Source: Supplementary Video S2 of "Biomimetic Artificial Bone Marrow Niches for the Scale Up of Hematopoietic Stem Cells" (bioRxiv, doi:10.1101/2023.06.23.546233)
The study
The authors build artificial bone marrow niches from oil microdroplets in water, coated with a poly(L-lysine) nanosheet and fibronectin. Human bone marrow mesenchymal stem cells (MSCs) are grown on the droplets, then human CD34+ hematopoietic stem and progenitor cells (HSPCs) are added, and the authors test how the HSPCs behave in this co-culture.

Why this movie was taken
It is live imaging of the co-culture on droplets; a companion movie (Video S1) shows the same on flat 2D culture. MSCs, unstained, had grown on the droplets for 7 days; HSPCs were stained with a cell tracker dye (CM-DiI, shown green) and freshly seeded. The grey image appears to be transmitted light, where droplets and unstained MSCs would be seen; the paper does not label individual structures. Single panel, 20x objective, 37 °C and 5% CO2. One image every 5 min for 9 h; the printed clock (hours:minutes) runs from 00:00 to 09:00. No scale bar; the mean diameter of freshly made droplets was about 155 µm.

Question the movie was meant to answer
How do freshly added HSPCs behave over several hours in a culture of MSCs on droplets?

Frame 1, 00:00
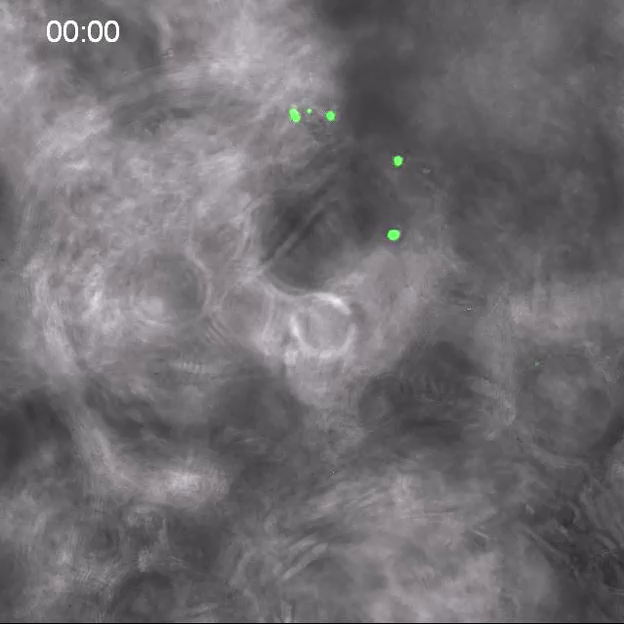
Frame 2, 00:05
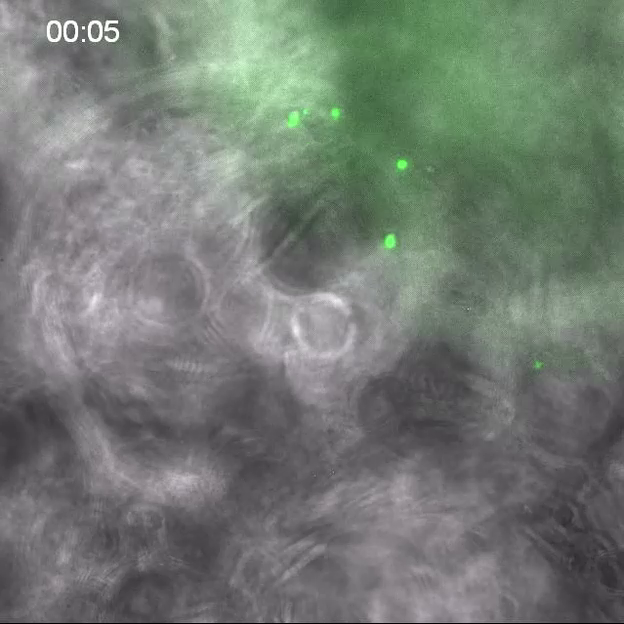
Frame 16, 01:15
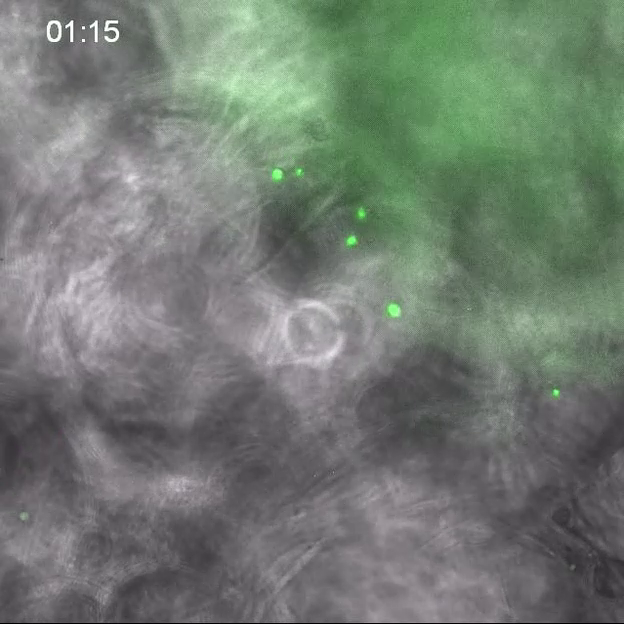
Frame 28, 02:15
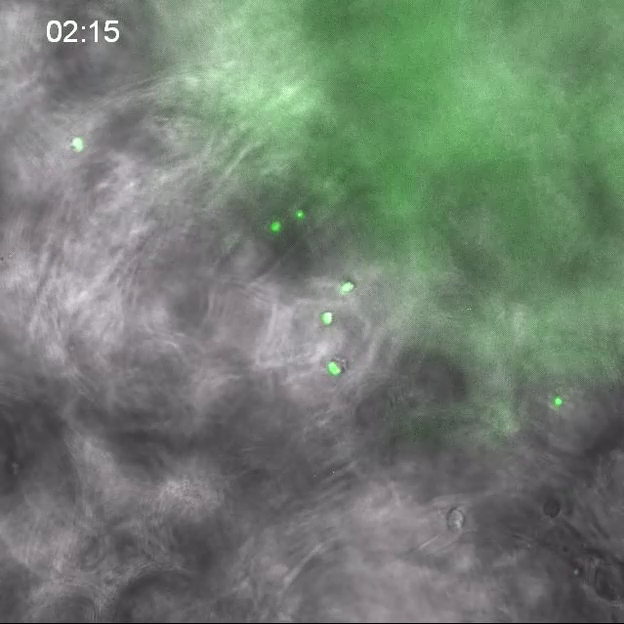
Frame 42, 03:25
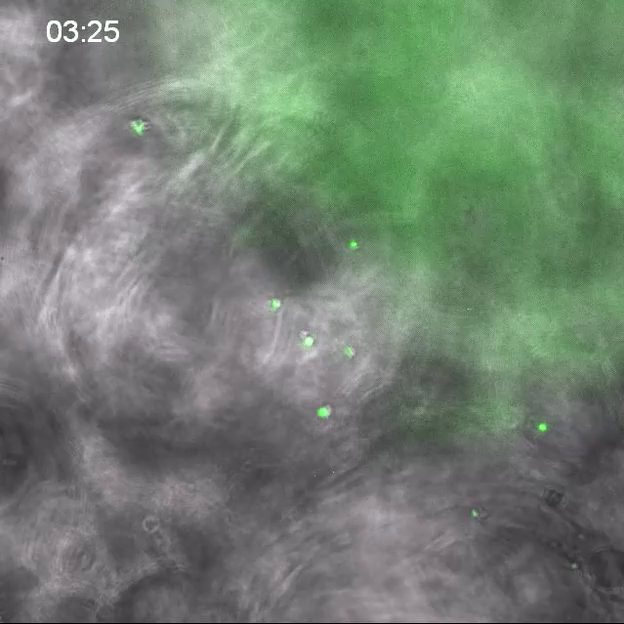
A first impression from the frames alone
HSPC slowing may depend on place rather than on time since seeding. Seen: late arrivals in the upper stroma are still travelling at 08:25-09:00. The second upper-left entrant then covers roughly 16 thumbnail pixels in 35 min, close to where one opening cell covered roughly 20 in its first 30 min. Cells already in the lower centre or far-right pocket barely move. Inference: the reported change from early travel to late holding could arise because cells run through a fast zone and collect in slow zones, not because every HSPC becomes more adhesive with time. This would change the answer to the movie's main question. Distances are rough readings from small images, and only a few cells can be compared.

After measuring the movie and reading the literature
Place alone does not explain cells slowing down
In one 9-hour movie of blood stem and progenitor cells on stroma-covered droplets, 9 of 11 cells followed long enough clearly slowed while late arrivals were still moving, and comparing cells at the same spot suggests location is not the whole reason, though this one field cannot say whether time since arrival, shared clock time or cell type is.

What cannot be decided comes first. There is one droplet field, 13 followed cells, no later-seeded cohort, no inert beads and no readout of contact. The test that could separate a cell's own arrival time from shared clock time was run and was inconclusive: both slopes span zero.

The claim was that slowing of fresh HSPCs may come from where they are, not from time. Its observation partly holds. Late arrivals are still moving: in the last hour F goes at 42 and H at 64 px/h, while D, I and J are nearly still. But F is not as fast as the opening cell B at two of three shared spots, and lower cells are not simply stuck: L and C speed up again in hour 7.

Of 11 cells followed long enough, 9 clearly slow after two hours in view; F and L do not. Is that just a change of ground? Probably not entirely. With place fixed, speed still falls with time, and no single cell carries the result. On the right rim E crosses at 35-45 px/h where B and C ran at 63-89 hours before.

The evidence is not clean. Only 9 of 14 matched-place pairs are slower late. E, passing after A2, is faster than it at 4 of 5 spots, so differences between cells matter. With every cell included, position predicts an unseen cell slightly better than time does; without three edge cells that reverses. Two entrants are both fast on the upper-left band hours apart, which fast ground or recent arrival would each explain. One uniform shutdown is unlikely, since F and H are fast late. So place is a real contender and a likely contributor, but place alone is the weaker account.

The cause is untested. Early cells share one heading and specks travel with E, as fading flow or rolling would give; a static grey image and uncorrelated jitter favour crawling. Adhesion is not measured. On flat stroma the early run is absent, a contrast of one field with one field.

The source paper plots no motility in the passages and the two figures viewed. Slowing after arrival, and whether place or intrinsic timing causes it, is published for human HSCs in mouse marrow (PMC4649139); switching between migrating and resting is in PMC5451425. What remains is a modest caution about reading this movie. Seeding a second cohort at 6 h, with beads, would decide.

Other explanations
1. Place, fast ground plus slow pockets, as the main cause (about 20%). FOR: upper cells E and F outrun most lower cells at one clock; E and F are both fast in the upper-left band hours apart, 91 and 105 px/h. AGAINST: within-place decline; large differences at one place and overlapping time (D 78 v C 13 px/h).
2. Passive carriage by fading flow, downhill rolling or settling (about 20%). FOR: opening-hour directions agree (resultant 0.90 and 0.80); unlabelled specks stay ~20-30 px ahead of E while it moves ~25 px right over 50 min. AGAINST: grey image static; step jitter uncorrelated between cells (mean r 0.04); neighbours differ several-fold. Not excluded.
3. Differences between cells, with fast cells leaving view (about 15%). FOR: A2 is 18-33 px/h on the rim where B and C were 63-89; first-2-h medians range 14-98 px/h. AGAINST: 9 of 11 cells slow individually.
4. Uniform loss of motility with light, dye or medium (about 5%). FOR: the clock trend. AGAINST: F and H fast late.

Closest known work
Nearest: PMC4649139 (opened). Human HSC-enriched cells in mouse marrow become less motile after transplant; the authors propose defining the niche as where HSCs stop moving, and weigh cell-intrinsic against microenvironment causes. Same: the time-or-place question and slowing after arrival. Differs: in vivo, over days. Left as new here: only hours-scale tracks on droplet-borne stroma, in one field, without a resolved cause.
PMC5451425 (opened): human HSPCs on stromal matrix switch between migrating and resting; mean 0.038 um/s, slower with integrin block. Differs: cell-free matrix, 25-45 min.
PMC2816998 (opened): CD34+ cells move in and out of stromal spheroids and some lodge at a boundary.
PMC9346000 (opened): stationary and motile HSC classes in mouse marrow.
PMC6631836 (opened): HSPC positions in MSC microcavities over 21 days.

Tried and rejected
My earlier reading, that each cell slows on its own arrival clock, is withdrawn as the main claim: the joint model could not separate the clocks and late entrants showed no significant fall with time in view. Automatic linking swapped identities at close passes, so I seeded by hand. The first waypoint set had a 20 px title offset; its numbers were discarded. F's track locked on a wrong spot at about 06:00-06:25 and was corrected; affected a check values were not used. L has a 37 px step and an approximate early track. Stage drift and whole-sheet creep were tested as the cause of motion and not supported. Shared step jitter as a sign of flow was not found. The first S1 script failed, rerun in a check. Windows from one cell are not independent, so the p-values quoted are nominal.

